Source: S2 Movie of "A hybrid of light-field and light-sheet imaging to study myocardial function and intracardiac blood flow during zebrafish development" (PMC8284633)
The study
The authors combine two kinds of fluorescence microscopy to film heart wall motion and blood cells in 3-D in living, anaesthetised zebrafish embryos mounted in agarose. Light-sheet slices of the heart muscle are aligned by cardiac phase after recording; blood cells are reconstructed in 3-D from light-field snapshots by a deep-learning model.

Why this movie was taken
It shows the method at different ages, in three example Tg(cmlc2:GFP; gata1a:dsRed) fish. Columns, left to right: 3, 4 and 5 days post fertilization (dpf). Top row: myocardium (cmlc2:GFP, green), x-y view. Middle and bottom rows: blood cells (gata1a:dsRed), x-y and x-z views; the caption calls them red, but the frames use a purple-to-yellow intensity scale. The circle above each column is not explained; it may mark progress through the recording or cardiac cycle. Acquisition was 200 volumes per second; playback speed is not stated. Scale bar 50 µm.

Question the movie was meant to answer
How do the myocardium and the blood cells move as the heart beats, and does this look different between the three ages?

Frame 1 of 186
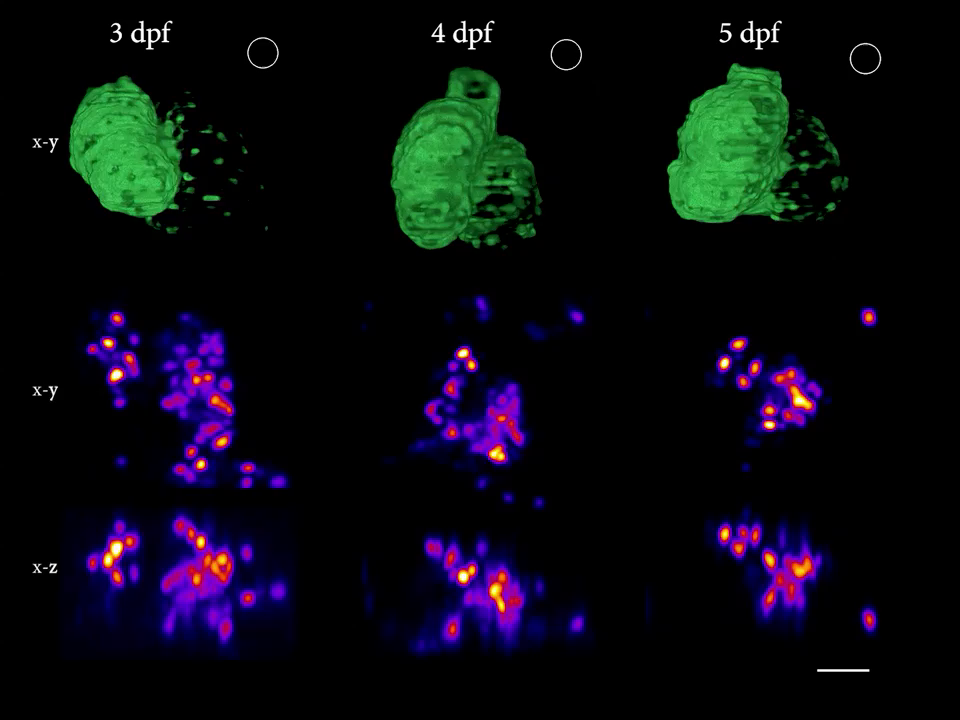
The embryonic zebrafish heart is a two-chambered pump in series. Venous blood enters the thin-walled atrium, which contracts and pushes it through the atrioventricular canal into the thicker ventricle, and the ventricle ejects it through the outflow tract. Pacemaker cells at the venous pole normally start each beat, and delayed conduction at the canal makes the ventricle contract after the atrium. Here cmlc2:GFP reports the cardiomyocytes and gata1a:dsRed the nucleated red cells, so wall motion can be compared with the flow it drives at three ages.

The ventricle is probably the compact, continuous GFP body in each fish, with an outflow-side neck visible at 4 and 5 dpf. The atrium beside it appears as scattered patches, most likely because its thin, dim wall falls below the rendering threshold, not because the muscle has gaps.

Red cells occupy both chambers, but they crowd the atrial side and are sparser and separately resolved on the ventricular side. This suggests a loaded atrium and a ventricle holding less blood, as before or early in ventricular filling. One frame cannot fix the phase, since wall motion and flow direction are not yet visible. With one fish per age, differences in cell number may reflect individuals or labelling rather than development.

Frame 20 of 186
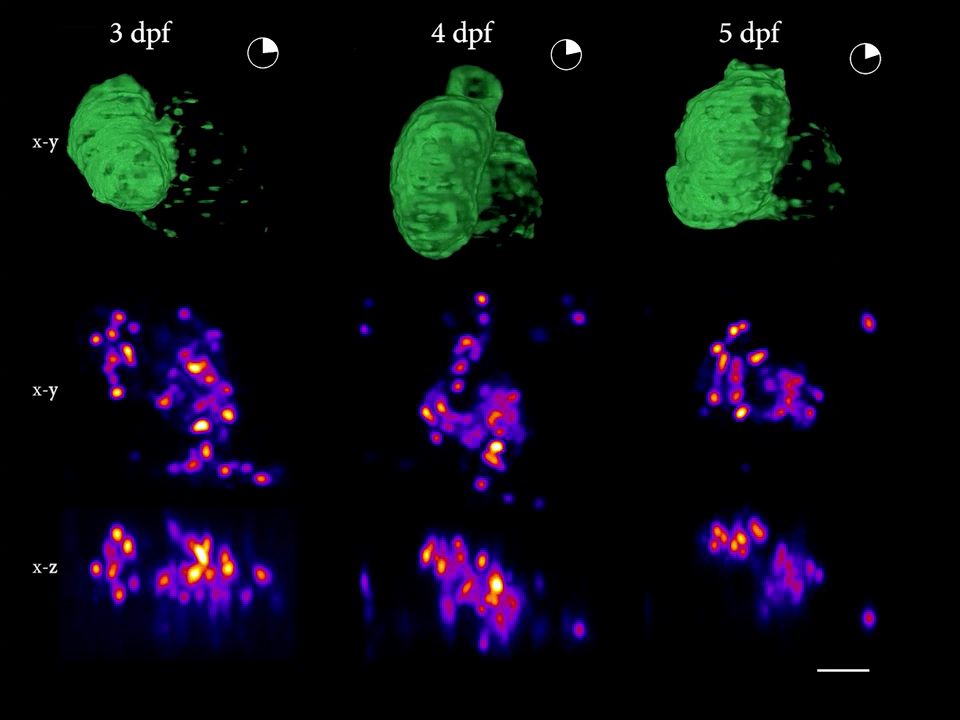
At 4 and 5 dpf the ventricle is filling as the atrium empties into it. Red cells first bridge the two clusters at 4 dpf, then string out across the presumed atrioventricular canal at 5 dpf. By the end, red-cell signal in the 5 dpf ventricle has about doubled, some of it drawn into streaks, while its atrial cluster has thinned; at 4 dpf the gain is still small. The ventricular myocardium stretches at the same time, its outline growing by about 7 to 8% in both; the 4 dpf ventricle lengthens and rounds out. The 5 dpf atrial GFP patches also draw inward, so atrial contraction is probably driving this filling. This supports the earlier pre-filling reading for these two fish.

At 4 dpf, cells also spread toward the outflow neck, but the ventricle is still enlarging, so this looks like redistribution within it rather than ejection.

The 3 dpf heart is in a different phase: its ventricle shrinks slightly, few cells cross, and cells line up at the likely venous inlet, consistent with atrial loading. This offset may only reflect where each recording starts, not age.

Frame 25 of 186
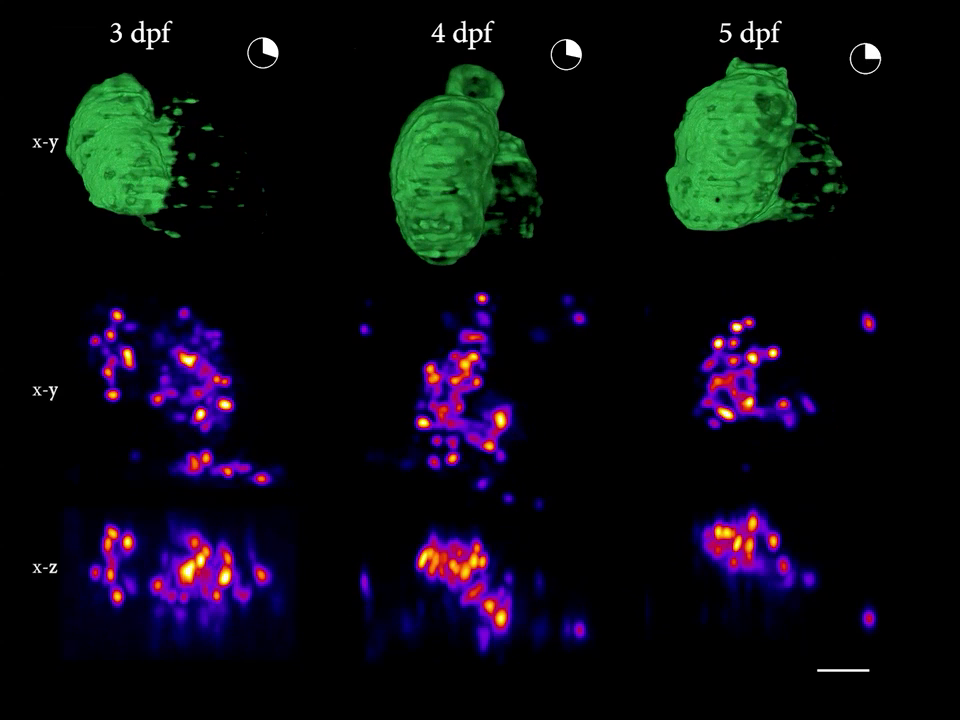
The atria at 4 and 5 dpf now empty into the ventricles at their fastest rate. At 4 dpf most of the transfer happens in this one pulse, with ventricular red-cell signal almost doubling while the atrium keeps a small remnant; incoming cells spread along the ventricle both toward the apex and toward the outflow. At 5 dpf, where transfer was already well under way, red cells funnel through a narrow stream, presumably the atrioventricular canal, until only a few remain on the atrial side, and the ventricle gains by about half again.

Both ventricles widen slightly toward the atrium, as expected if relaxed muscle is stretched by incoming blood. Cells nearest the outflow barely move, so ejection has probably not begun.

At 3 dpf the ventricular cells hardly move. The atrial cells shift slightly toward the ventricle and a gap opens behind them at the inlet, perhaps marking the end of atrial loading and the start of atrial contraction.

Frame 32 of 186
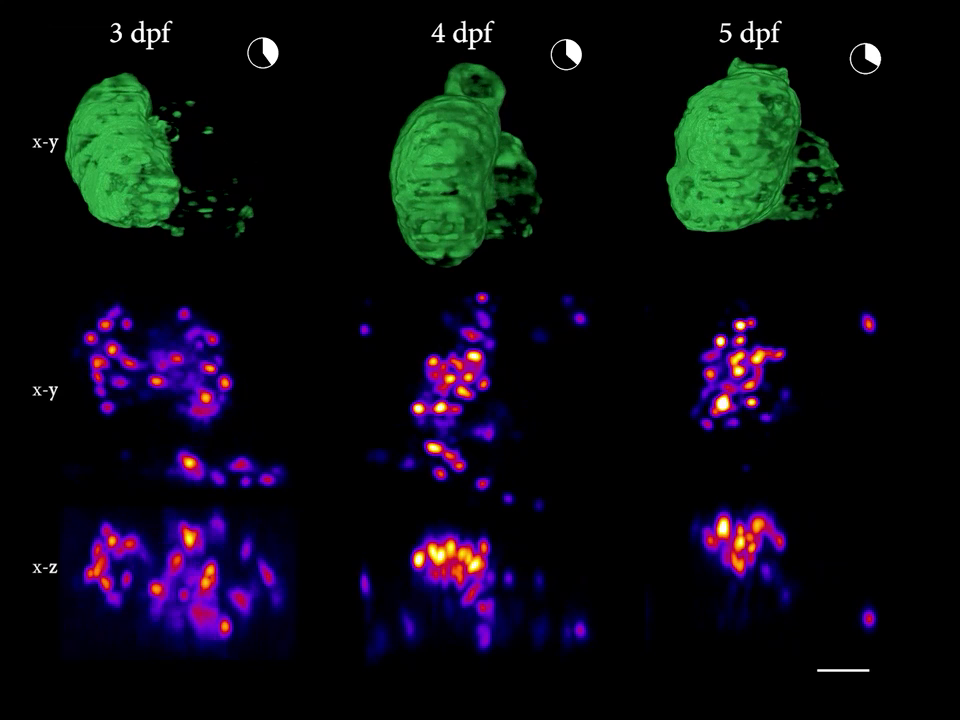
The 3 dpf heart now enters the filling phase that the older two are finishing. Its ventricular red-cell signal rises by about a quarter as atrial cells thin out and begin to bridge the gap, while the ventricular myocardium lengthens and bulges toward the atrium. This supports the earlier guess that its atrium was starting to contract. Midway, a cell or short file of cells drops from the base of the atrium, stretches into a short streak and joins those at the presumed venous inlet, frame after frame in the same backward direction. The contracting atrium therefore seems to squeeze blood both ways, plausible where no competent valve guards the inlet.

At 4 dpf, the atrial remnant largely drains, and the ventricular cells settle into a main group and a smaller one near the apex. At 5 dpf the last stragglers cross and the cells spread out. Motion in both then slows while their ventricles stay distended and outflow cells hardly advance, so these hearts are probably near end-diastole, with ejection not yet visible.

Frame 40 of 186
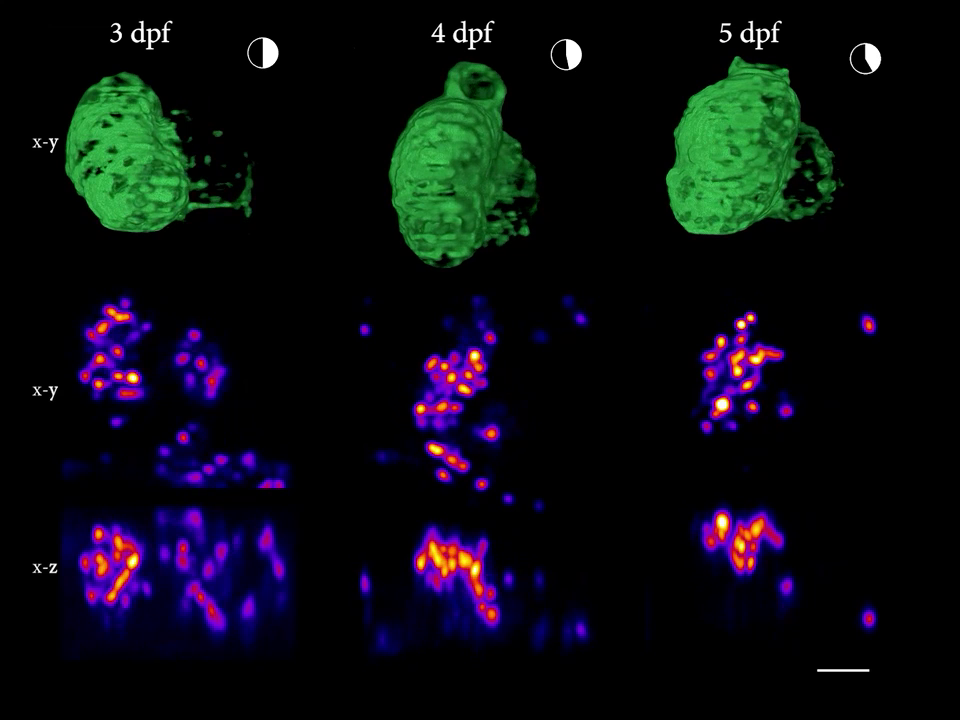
The 3 dpf ventricle now takes its main filling pulse, repeating the sequence seen earlier in the older two. Midway, red cells blur into a narrow streak joining the chambers, probably a fast jet through the atrioventricular canal; afterwards the ventricle is crowded and only a handful of cells remain in the atrium. The ventricular myocardium swells toward the atrium, and gaps open in its GFP surface, probably where stretched, thinner wall drops below the rendering threshold. Meanwhile a faint trail runs from the base of the atrium to the presumed venous inlet, where a clump brightens and then loosens; this fits continued backflow, though cells arriving from the veins could contribute.

At 4 and 5 dpf, ventricular cells barely move and the walls stay distended, consistent with a pause at end-diastole. A red cell becomes distinct on the atrial side of each, and the 5 dpf atrial wall rounds outward, so these atria are probably relaxing and starting to refill before ventricular ejection is visible. Cells near the 4 dpf outflow fade, but without a shrinking ventricle this is not clear ejection.

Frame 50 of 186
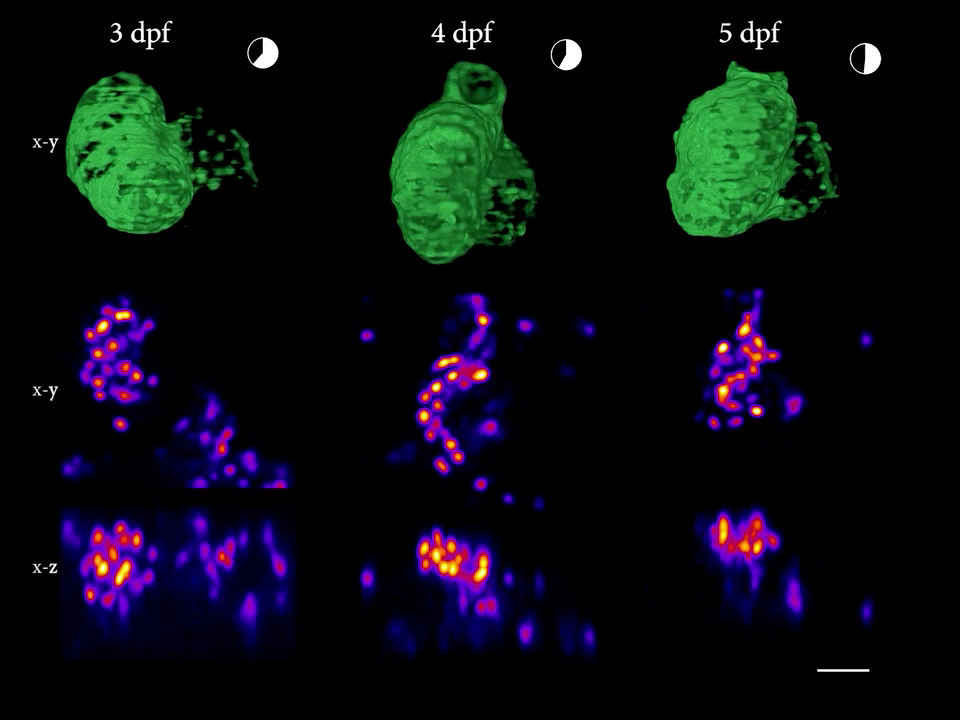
The 4 dpf ventricle has probably begun to eject. Its red cells accelerate into the outflow neck, drawing out into a short streak late on, while those behind merge with the apical group into a single curved file. The ventricle shortens only slightly at the apex, so this is early systole. The 5 dpf heart follows more weakly: its cells stretch toward the outflow, a faint trail appears ahead of them, and the ventricle narrows a little. Both atria gain or shift only a few cells, so refilling remains slow.

The 3 dpf atrium finishes emptying, but not only forward. Its last cells trail in a faint streak toward the presumed venous inlet, where cells accumulate as the atrium clears. This strengthens the case for backflow during late atrial contraction, presumably because the inlet resists reflux poorly. The inlet cells then slow and edge back toward the atrium, suggesting it is relaxing and starting to refill. Its ventricle stays full with little cell movement, the same end-diastolic pause the older hearts have just left.

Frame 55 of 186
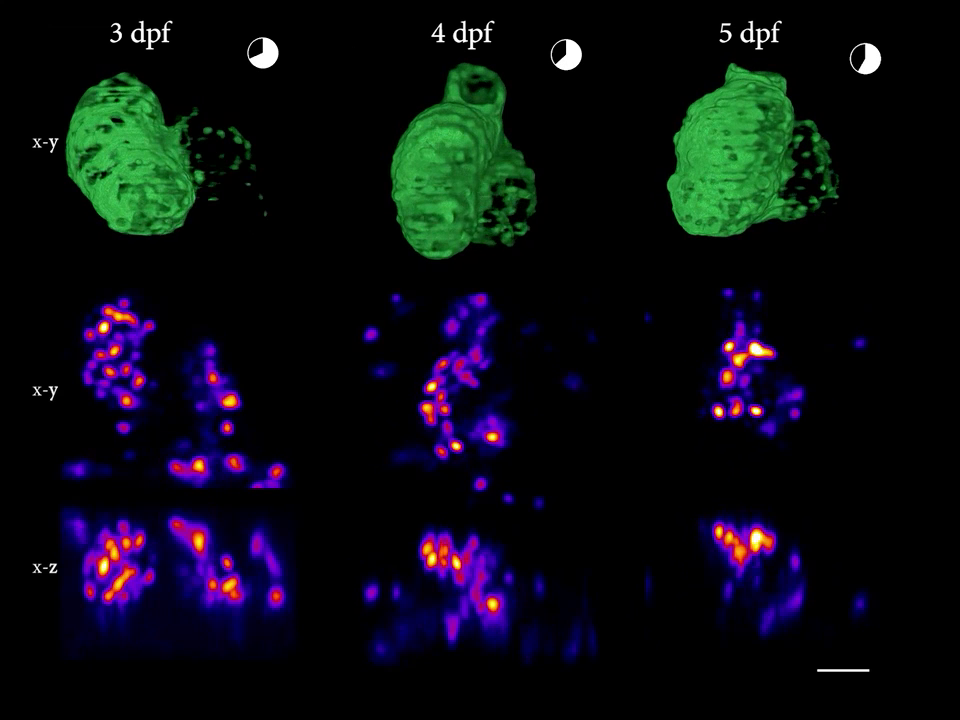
Ejection is now clear at 4 and 5 dpf, as contracting ventricles drive blood out of the outflow tract. At 5 dpf a file of red cells brightens in the outflow and then clears, leaving the ventricle with fewer cells, while those nearest the apex barely move. At 4 dpf the file breaks up as cells stream into the neck and trail deeper in x-z, so the outflow path probably runs partly in depth. Both ventricles shrink only slightly, by shortening at the 4 dpf apex and narrowing at 5 dpf, so systole is probably far from over. Their atria gain signal, consistent with refilling during ventricular systole.

At 3 dpf the atrium refills in earnest. Cells advance from the presumed inlet toward the canal, others gather behind them, and the atrial GFP patches spread outward and thin, as expected of a relaxing, stretching wall. This supports the earlier refilling reading. Its ventricle stays full with little cell movement, so atrial filling begins before visible ejection here too.

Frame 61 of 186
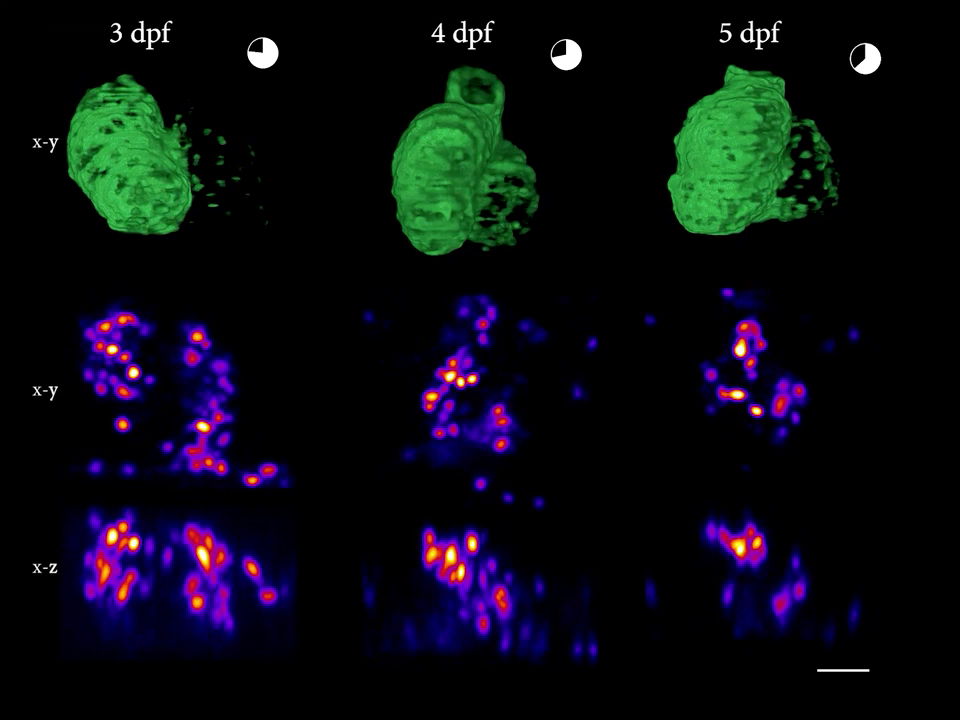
The 4 and 5 dpf ventricles keep ejecting, and their contraction now reaches blood deeper in the chamber. At 5 dpf, red cells draw out into a bright streak through the outflow, then mostly clear. Behind them, some of the cells nearest the apex, which barely moved before, start toward the outflow. At 4 dpf, cells leave the neck faster than they are replaced while the rest climb from the apex, and the ventricle shortens a little further.

All three atria load meanwhile. The 3 dpf atrium fills fastest, as inlet cells stream in and form a continuous column to the canal while its GFP patches spread and thin. Red cells become more distinct in the older atria, and the 4 dpf wall expands as a faint, deep stream joins the atrium from beside the ventricular apex, probably its venous inflow. Relaxation and venous pressure probably start this filling; ventricular shortening may assist by suction in the older fish.

The 3 dpf ventricle narrows slightly, its cells shift toward the presumed outflow end and its red-cell signal falls by about a seventh, so systole is probably starting, though no cell is seen to leave.

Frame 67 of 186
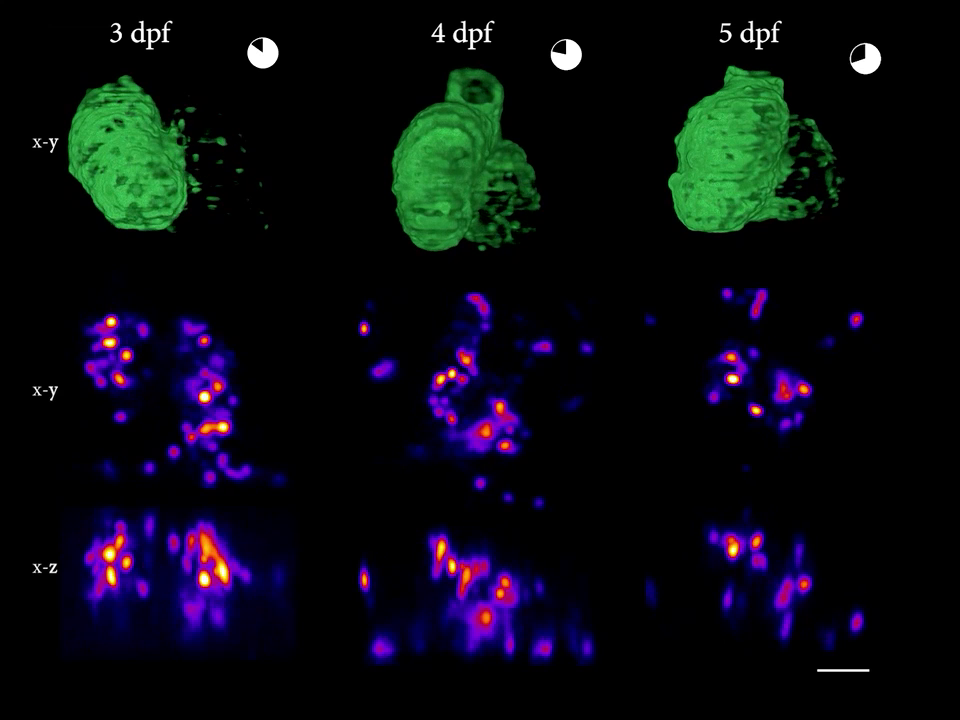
The 3 dpf ventricle is now contracting, so all three ventricles are in systole. Its lower edge and atrial side draw in, its GFP surface gaps partly close, and its red cells shift together toward the outflow end. Closing gaps fit the earlier idea that stretch thins the wall: shortening muscle conserves volume, so it thickens. Its atrium keeps loading, pulling the inlet cells inward and up the column toward the canal.

At 5 dpf, a second file of cells stretches through the outflow and clears, leaving only a few ventricular cells, one of which hardly moves. At 4 dpf, cells run up the neck and those behind thin into a curved row, perhaps following the chamber wall. Both outlines shrink only a little compared with this cell loss, probably because the wall thickens inward. Both atria gain cells.

Cells outside the heart also brighten, and one beside the 4 dpf ventricle moves steadily away, possibly in a vessel receiving the ejected pulse, though no connection is visible.

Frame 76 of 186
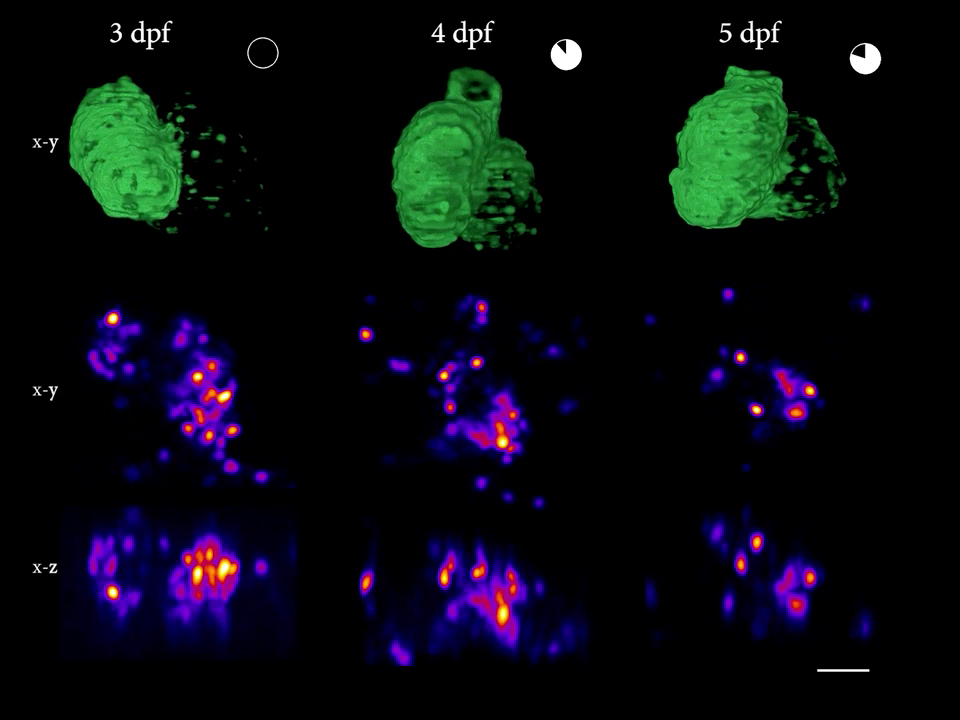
The 3 dpf ventricle now ejects clearly, settling the systole that was only beginning before. Its apical and atrial-side walls draw in, and its bright cluster of red cells thins to a smaller group near the outflow end. Blood returns at the same time: a file of cells runs from the presumed inlet into the atrium, which becomes crowded while the tail of the file shortens to two cells. The atrium is reloaded before the ventricle finishes, as in the first frame. The 3 dpf circle also resets here, so it probably marks one heartbeat, and that beat spans fewer frames than in the older fish.

Those ventricles approach end-systole. A last short file leaves at 5 dpf, leaving about three cells, including one that still hardly moves, perhaps in a wall recess with slow flow. The 4 dpf ventricle also thins to scattered cells. Both apices shorten slightly while the atria gain cells, with no obvious reflux across the canal.

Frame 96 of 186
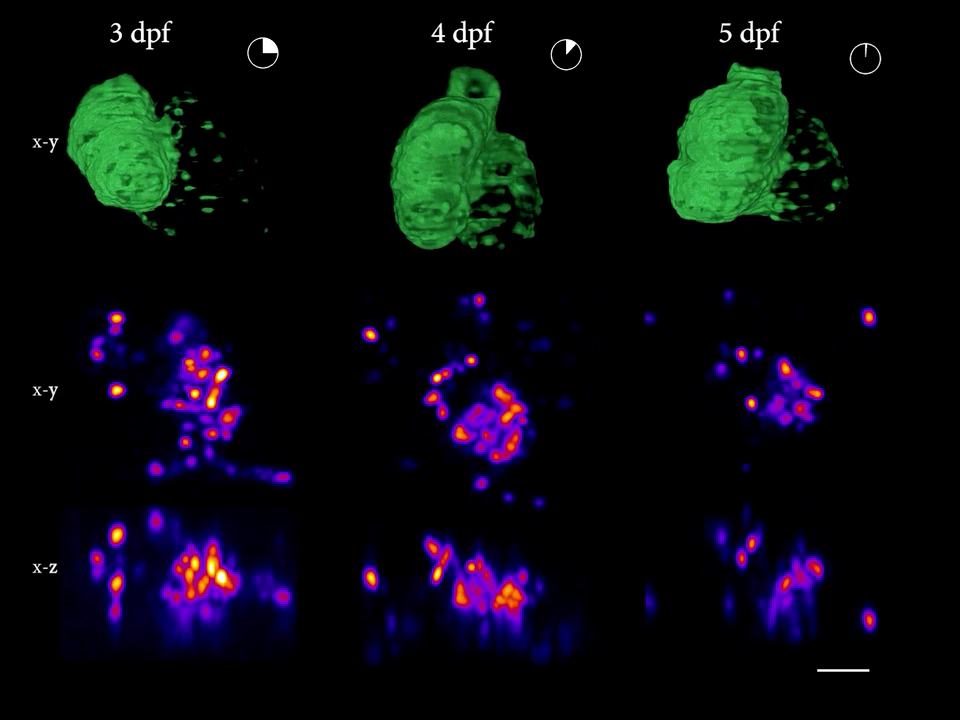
All three hearts are at the turn between beats, with ventricles near end-systole and atria loaded for the next contraction. The 3 dpf ventricle wrings out last: its apex draws in and its remaining red-cell cluster thins to about four separate cells. Its packed atrium gains about a sixth more signal by mid-interval and then levels off, while cells line up from both sides of the presumed inlet, possibly in paired veins converging on the heart.

At 4 dpf a last few cells clear the outflow neck. The atrium then does most of the changing, as its compact cluster spreads into a broad, rounded mass and its GFP patches open into larger gaps, as expected of a stretching wall. The 5 dpf atrium also gains cells, while its ventricular stragglers barely move. No clear crossing of the canal is seen, consistent with atrial filling before the ventricles refill.

The 4 and then 5 dpf circles reset too, back in the loaded-atrium state of the first frame. Wall shapes recur after about 79, 85 and 93 frames at 3, 4 and 5 dpf, so the 3 dpf circle reset slightly before its beat was complete. One fish per age cannot establish an age trend.

